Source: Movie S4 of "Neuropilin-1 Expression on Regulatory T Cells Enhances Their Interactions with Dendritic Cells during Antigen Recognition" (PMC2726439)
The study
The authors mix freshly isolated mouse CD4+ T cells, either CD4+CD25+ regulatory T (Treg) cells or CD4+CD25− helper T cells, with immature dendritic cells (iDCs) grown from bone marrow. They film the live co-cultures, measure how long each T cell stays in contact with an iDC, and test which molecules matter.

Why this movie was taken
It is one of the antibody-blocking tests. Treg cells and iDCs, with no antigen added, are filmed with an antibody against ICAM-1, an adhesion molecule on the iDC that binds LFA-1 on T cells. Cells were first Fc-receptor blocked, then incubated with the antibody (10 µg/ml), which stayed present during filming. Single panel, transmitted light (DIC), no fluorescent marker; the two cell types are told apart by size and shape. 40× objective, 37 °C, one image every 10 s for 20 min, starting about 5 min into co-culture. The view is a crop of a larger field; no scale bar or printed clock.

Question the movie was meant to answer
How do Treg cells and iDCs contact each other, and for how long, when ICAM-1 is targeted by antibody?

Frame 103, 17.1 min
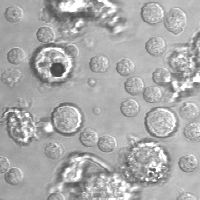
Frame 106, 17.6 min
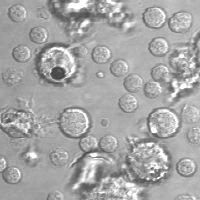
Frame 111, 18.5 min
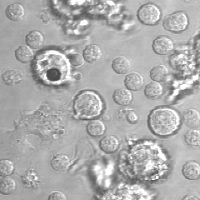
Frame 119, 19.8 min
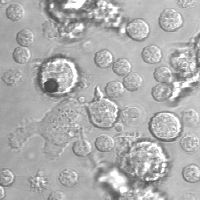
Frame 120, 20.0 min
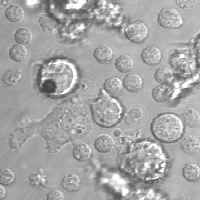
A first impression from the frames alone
The small round iDC reverses course and moves quickly away from the flat iDC before it looks polarised. Seen: this smooth, spherical cell shifts slowly one way for about 16 min, together with other loosely attached cells. From about 17.1 min it moves the opposite way by roughly two Treg-cell diameters in 3 min. Nearby Treg cells and the central iDC show no comparable shift, so a uniform current is a poor explanation. Fine strands link it to the flat iDC at about 17.6 min, and the flat iDC spreads toward it from 18.0 min. Inference: this could be contact-triggered repulsion, pushing by the advancing sheet, release of tension in the strands, or the start of the cell's own crawling. Movement that begins while the cell is still round argues that the visible protrusion is not the first driver.

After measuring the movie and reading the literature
A round dendritic cell reverses as another arrives
In one event in one movie, a loosely attached round dendritic cell that had drifted one way for about 17 minutes turned round and moved off about four times faster just as a crawling, spreading dendritic cell closed in on it, most simply because it was pushed or carried, though force was not measured.

This is one event in one movie (1 of 1 pair; 0 of 5 other movies repeat it), and the tests that would separate pushing from an active run, such as membrane labels, force, strand cutting or drug treatment, cannot be run on it.

A smooth round dendritic cell lies loosely on the glass between a flat, crawling dendritic cell and a central round one. It drifts leftward from x=126 to 64 px over the first 17 min. At frames 102-103 it reverses, and moves right at a mean of 2.4 px per 10 s until the end, some four times its earlier speed and about 2.5 Treg diameters in all. No earlier window of that length has a rightward displacement above 5 px. The reversal is real and correctly dated.

The order of events changes the reading. The first reader put the flat cell's spreading at 18 min, after the reversal. A kymograph, read by eye, shows its edge advancing from about 14.6 min while the round cell's near rim hardly moves. The visible gap shrinks from 14-21 px to 8-9 px at frame 102. The round cell then turns, and the two go on together with hardly any visible gap. Strands are seen at frames 105-107, after onset. The round cell's protrusion, clear at frame 115, is not on its leading side.

Static cells exclude stage drift; a Treg moving the other way, a dust sphere that stays in the path and a particle falling leftward speak against a uniform current.

Several measurements go against a simple push. A gap is still visible at onset. The first step is mainly upward, and the path zigzags. The central cell, said not to shift, rolls about 16 px upward at the same moment. The right-hand round cell also shifts slightly rightward late on. No clean front speed could be measured after contact. In Movie S6 a round cell in contact with another iDC stayed put. In S3 a round cell did travel over 100 px beside a motile iDC, but it looks carried rather than pushed away.

The simplest account remains mechanical: a crawling cell shoves or carries a weakly adherent neighbour, about even odds. An active run triggered by touch is possible, but the pair never separates. Strand recoil is unlikely.

The paper scores T cell contacts only. Dendritic cells pushing inert obstacles and contact repulsion between hemocytes are in print. What is left is one ordinary example with a dendritic cell as the load; a role for anti-ICAM-1 is untested.

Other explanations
(a) Contact-triggered active run (contact repulsion, chase-and-run): about 20%. For: onset depends on proximity and the cell later deforms and protrudes. Against: the flat iDC does not retract, the pair does not separate, the protrusion comes about 2 min late and on the wrong side. (b) Local disturbance or current: about 13%. For: the central iDC rolls up about 16 px at frames 100-106, the round cell's first step is also upward, the right-hand round iDC shifts about 5-7 px rightward late on, and a falling particle passes at frames 101-106. Against: neighbours move in different directions, static cells stay put, the particle goes the opposite way. (c) Spontaneous crawling: about 10%. For: not round at frames 111-120, zigzag path, and a hidden ventral lamella cannot be excluded. Against: coincidence with the flat cell's arrival. (d) Recoil of strand tension: about 7%. Against: steady mean speed for 17 intervals rather than a decaying jump; strands seen only after onset; a tense strand would pull the cell toward the flat iDC.

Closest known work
Nearest opened: PMC12307229 (keyword passages): migrating dendritic cells displace beads and deform agarose or collagen by actin pushing; same cell type and idea, but confined cells and an inert load. PMC4398973 (opened, keyword passages): contact repulsion in Drosophila hemocytes, with lamellar contact, tension, then separation; same kind of trigger, but here the pair stays together. Seen as search openings only: PMC6364505, amoebae carrying micro-cargo by unspecific adhesion; PMC7012813, model of neural crest-placode chase-and-run. Left as new: only that the moved object is another dendritic cell on an open coverslip, in one event.

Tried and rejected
Stage drift (static references). Splice or repeated frames: no abnormal frame difference at frames 101-104. Uniform current. Automatic front after contact rejected because it locks on to the round cell's rim (a constant offset of about 4 px); linear fit of the pre-contact front rejected because of contamination. Circle-fit tracks of several Tregs and the early round-cell track (before about frame 85) drifted to other objects, as did some Treg template tracks; those parts are not used. The a check track in S3 was lost and replaced by a hand-guided circle search. The use of the S1, S2 and S6 cells as untouched controls is withdrawn.

